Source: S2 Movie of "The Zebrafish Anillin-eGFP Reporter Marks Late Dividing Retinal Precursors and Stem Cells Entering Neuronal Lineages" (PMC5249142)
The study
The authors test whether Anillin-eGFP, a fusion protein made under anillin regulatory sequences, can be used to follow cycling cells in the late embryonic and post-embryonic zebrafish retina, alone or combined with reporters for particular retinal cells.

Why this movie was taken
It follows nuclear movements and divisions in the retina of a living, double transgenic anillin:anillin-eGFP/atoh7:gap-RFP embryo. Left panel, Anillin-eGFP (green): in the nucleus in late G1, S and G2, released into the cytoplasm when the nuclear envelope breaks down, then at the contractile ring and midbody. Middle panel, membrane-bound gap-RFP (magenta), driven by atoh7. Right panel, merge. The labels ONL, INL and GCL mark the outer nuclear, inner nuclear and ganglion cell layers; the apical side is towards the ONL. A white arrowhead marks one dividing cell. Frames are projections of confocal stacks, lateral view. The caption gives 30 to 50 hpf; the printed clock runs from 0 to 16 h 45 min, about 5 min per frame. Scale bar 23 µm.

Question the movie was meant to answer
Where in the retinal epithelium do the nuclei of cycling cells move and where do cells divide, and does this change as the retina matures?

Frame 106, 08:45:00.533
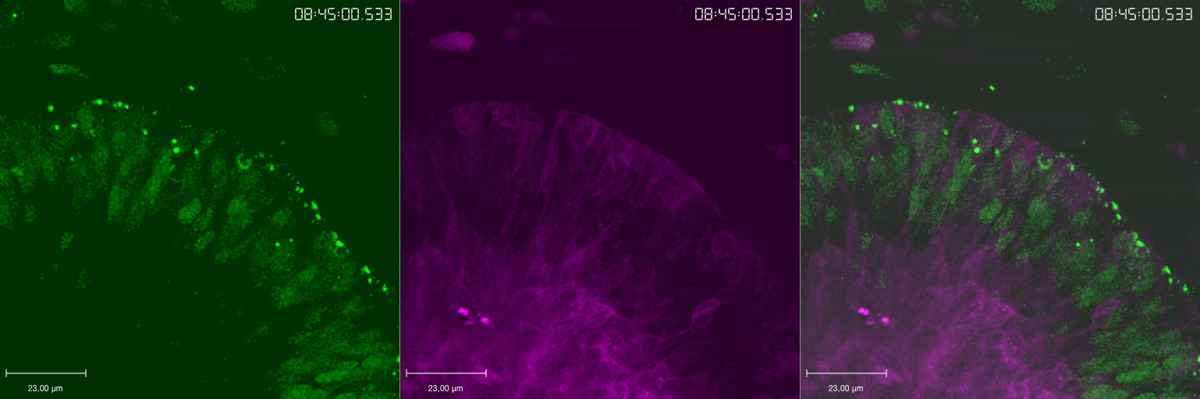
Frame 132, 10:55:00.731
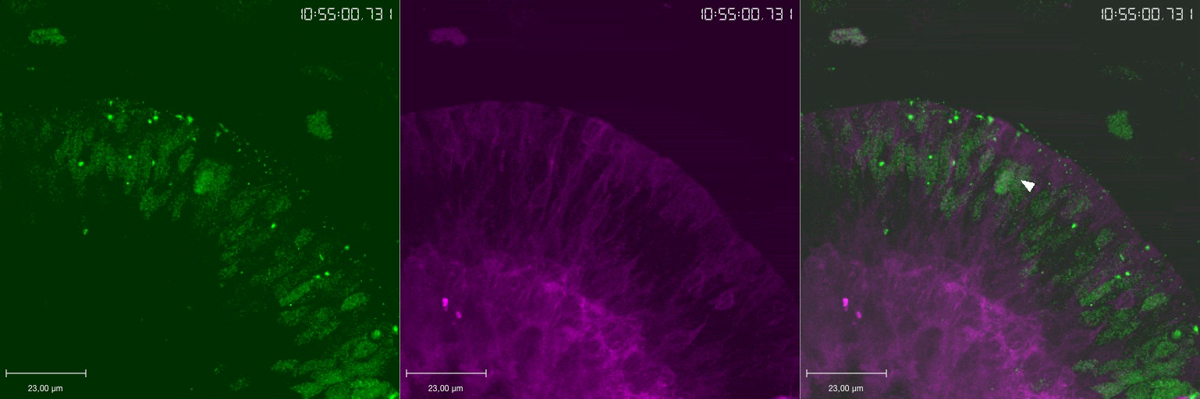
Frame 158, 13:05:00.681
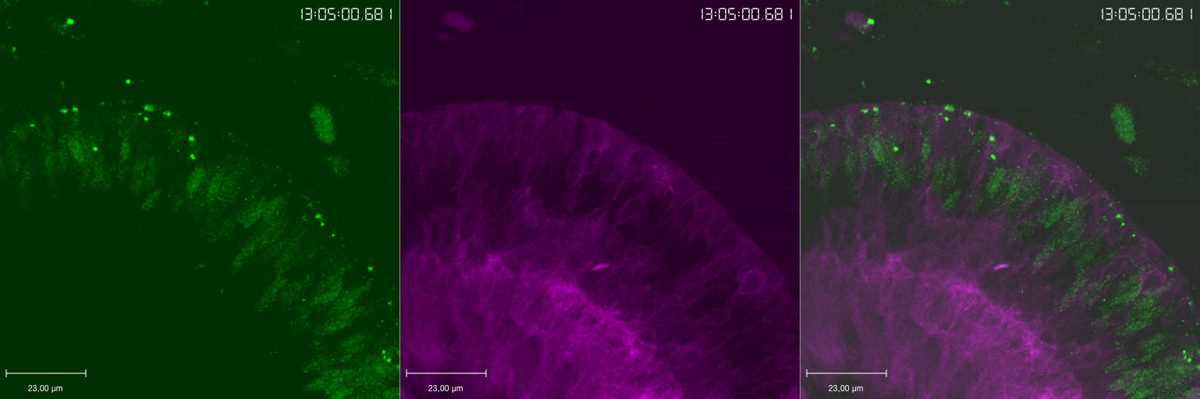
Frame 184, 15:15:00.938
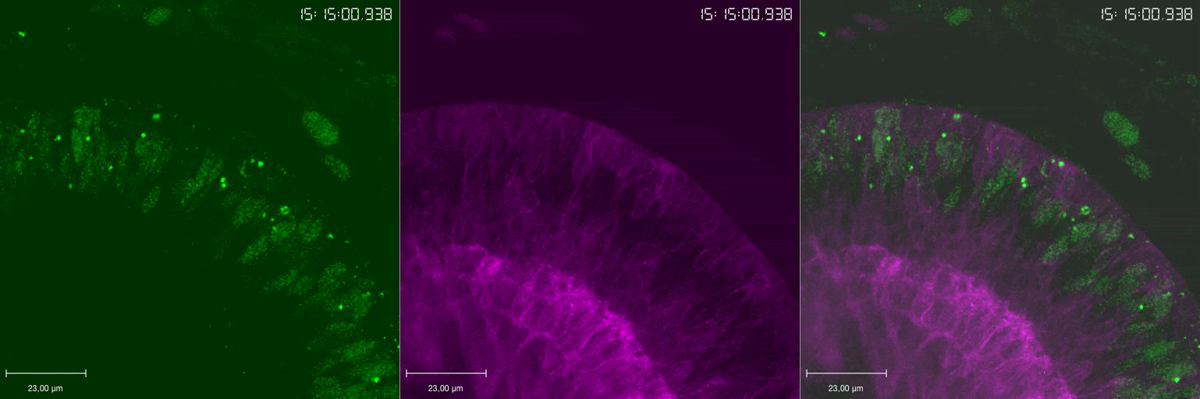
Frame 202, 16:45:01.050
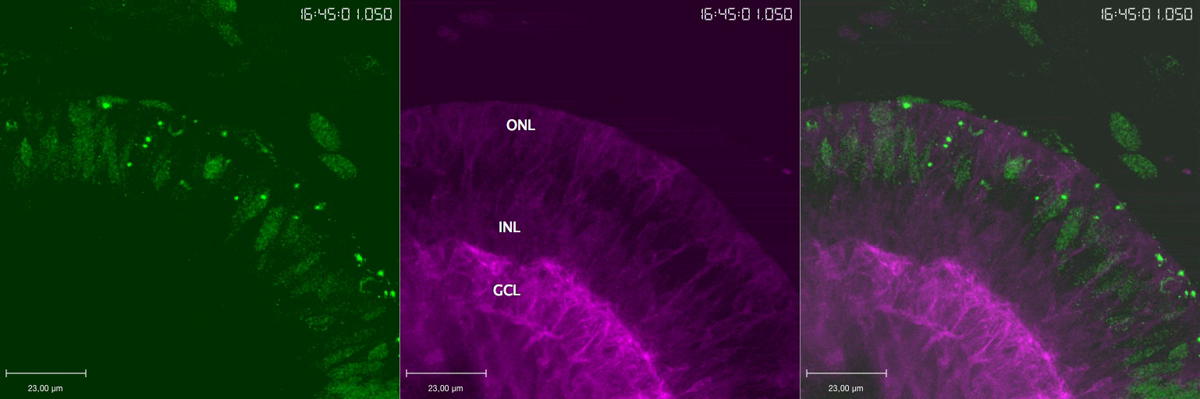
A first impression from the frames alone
Cytokinesis relocates from the apical surface into the nuclear band as layers form. Seen: early frames carry a dense row of Anillin spots and cups on the apical surface and almost none deeper. Late frames carry fewer surface spots and repeated small rings and spots roughly 8-20 µm deep, with some rings replaced by spots within 5 min. Dimming cannot produce a rise in deep spots. Inference: a population of late precursors divides within the forming layer while some near-apical division continues, so two division sites coexist.

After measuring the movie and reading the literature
Late retinal cells divide below the surface
As this fish retina sorts into layers, divisions at its outer surface become fewer and a growing share of cells finish dividing deeper, inside the forming inner layer, as the paper's authors state and others had filmed before.

What could not be tested comes first: true depth in 3D, a second embryo, and the identity of the deep cells. All counts are from one embryo and one projection.

Early in the movie, retinal cells finish dividing at the outer, apical face, where Anillin rings and midbodies form a row. Later that row thins, and new rings and midbodies appear inside the band of green nuclei, in what becomes the outer inner nuclear layer.

I fitted the apical surface through time and followed new persistent Anillin spots. Those first seen 8-20 µm deep were 7 of 114 in the first quarter, then 14 of 118, 26 of 97 and 31 of 82. Shifting the surface by 3 µm either way keeps the rise, while events within 4 µm of the surface fell from 83 to 26. This is a change in share, not a complete move, and deep events are not absent early.

Do the deep spots arise there? In 16 of the 31 late deep events a clear ring, arc or bar becomes a spot in the next frame; 4 are faint and 11 are spot-only or ambiguous, by my unblinded scoring. Of 45 late tracks ending deep, 4 began near the surface, so inward-carried old midbodies are at most a minority, although linking is imperfect. Bright early nuclei hide some deep spots, but pasted-in late spots were recovered as tracks in 77% of early trials against 96% late, too small a difference.

Some measurements went against the finding. An automated ring detector found 2 deep rings in every quarter, low thresholds gave no clean rise, and raw deep counts dipped before rising.

The best explanation is that committed late precursors divide within the forming layer beside continuing apical division. That horizontal-cell precursors contribute is inferred from other data, and why the site changes is untested.

The source paper says this itself, pointing to this movie: mitoses also occur non-apically as nuclear migration becomes confined to the inner nuclear layer. Its figures show non-apical mitoses at 48 hpf and 3 dpf, and count apical and non-apical cycling cells. Independent live imaging placed horizontal-cell divisions beside or on the way to the outer plexiform layer, and later work agrees. Only the depth time course is left as new, and it quantifies a reported result. A difference in furrow shape rests on three closed late rings with early counterexamples. Interest is low.

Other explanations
(1) Old apical midbodies carried inward: about 5% as main cause. 4 of 45 late deep-ending tracks started at <6 µm (right margin included) and 16 of 31 deep events begin as ring, arc or bar. Against my rejection: linking is imperfect (74 long tracks after time-shuffling vs 122 real), and 5 of 31 had a strong spot within 4 µm beforehand. (2) Unmasking as nuclei dim: about 5%; recovery 77% to 96% for tracks cannot turn 7/114 into 31/82. (3) Projection, tilt or focus: about 10% for part of the events; a +/-3 µm surface error does not remove the rise, and single optical sections in the paper show deep mitoses, but z is not available for these events. (4) ONL thickening alone: about 5%; it does not explain rings formed at 11-18 µm inside the nuclear band.

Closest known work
Nearest, opened: PMC5249142 (source), same movie and same conclusion; what is left is only a depth time course. Nearest independent, opened: PMC4529032, live imaging in which horizontal-cell precursors divide beside the forming OPL (10/16) or en route (6/16); same site, cell type resolved, different label. PMC9208757 (opened): terminal mitosis of horizontal precursors en route to their layer. PMC5356445 (opened): non-apical progenitors elsewhere in zebrafish CNS, citing retinal ones. PMC9125163: abstract only, non-apical retinal mitoses in birds. Weber 2014 and Godinho 2007, cited by these, could not be read; by its title Weber is the direct precedent.

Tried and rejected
Low-threshold spot counts: dominated by nuclear texture early. Automated ring detector: too strict late, no increase (2, 2, 2, 2 deep rings). First tracking run included the right margin, where the edge cuts the surface (11 vs 36 deep births); repeated with x<345. Prior-spot test at 8 µm radius gives only 15 of 31 clear because unrelated neighbours fall inside.

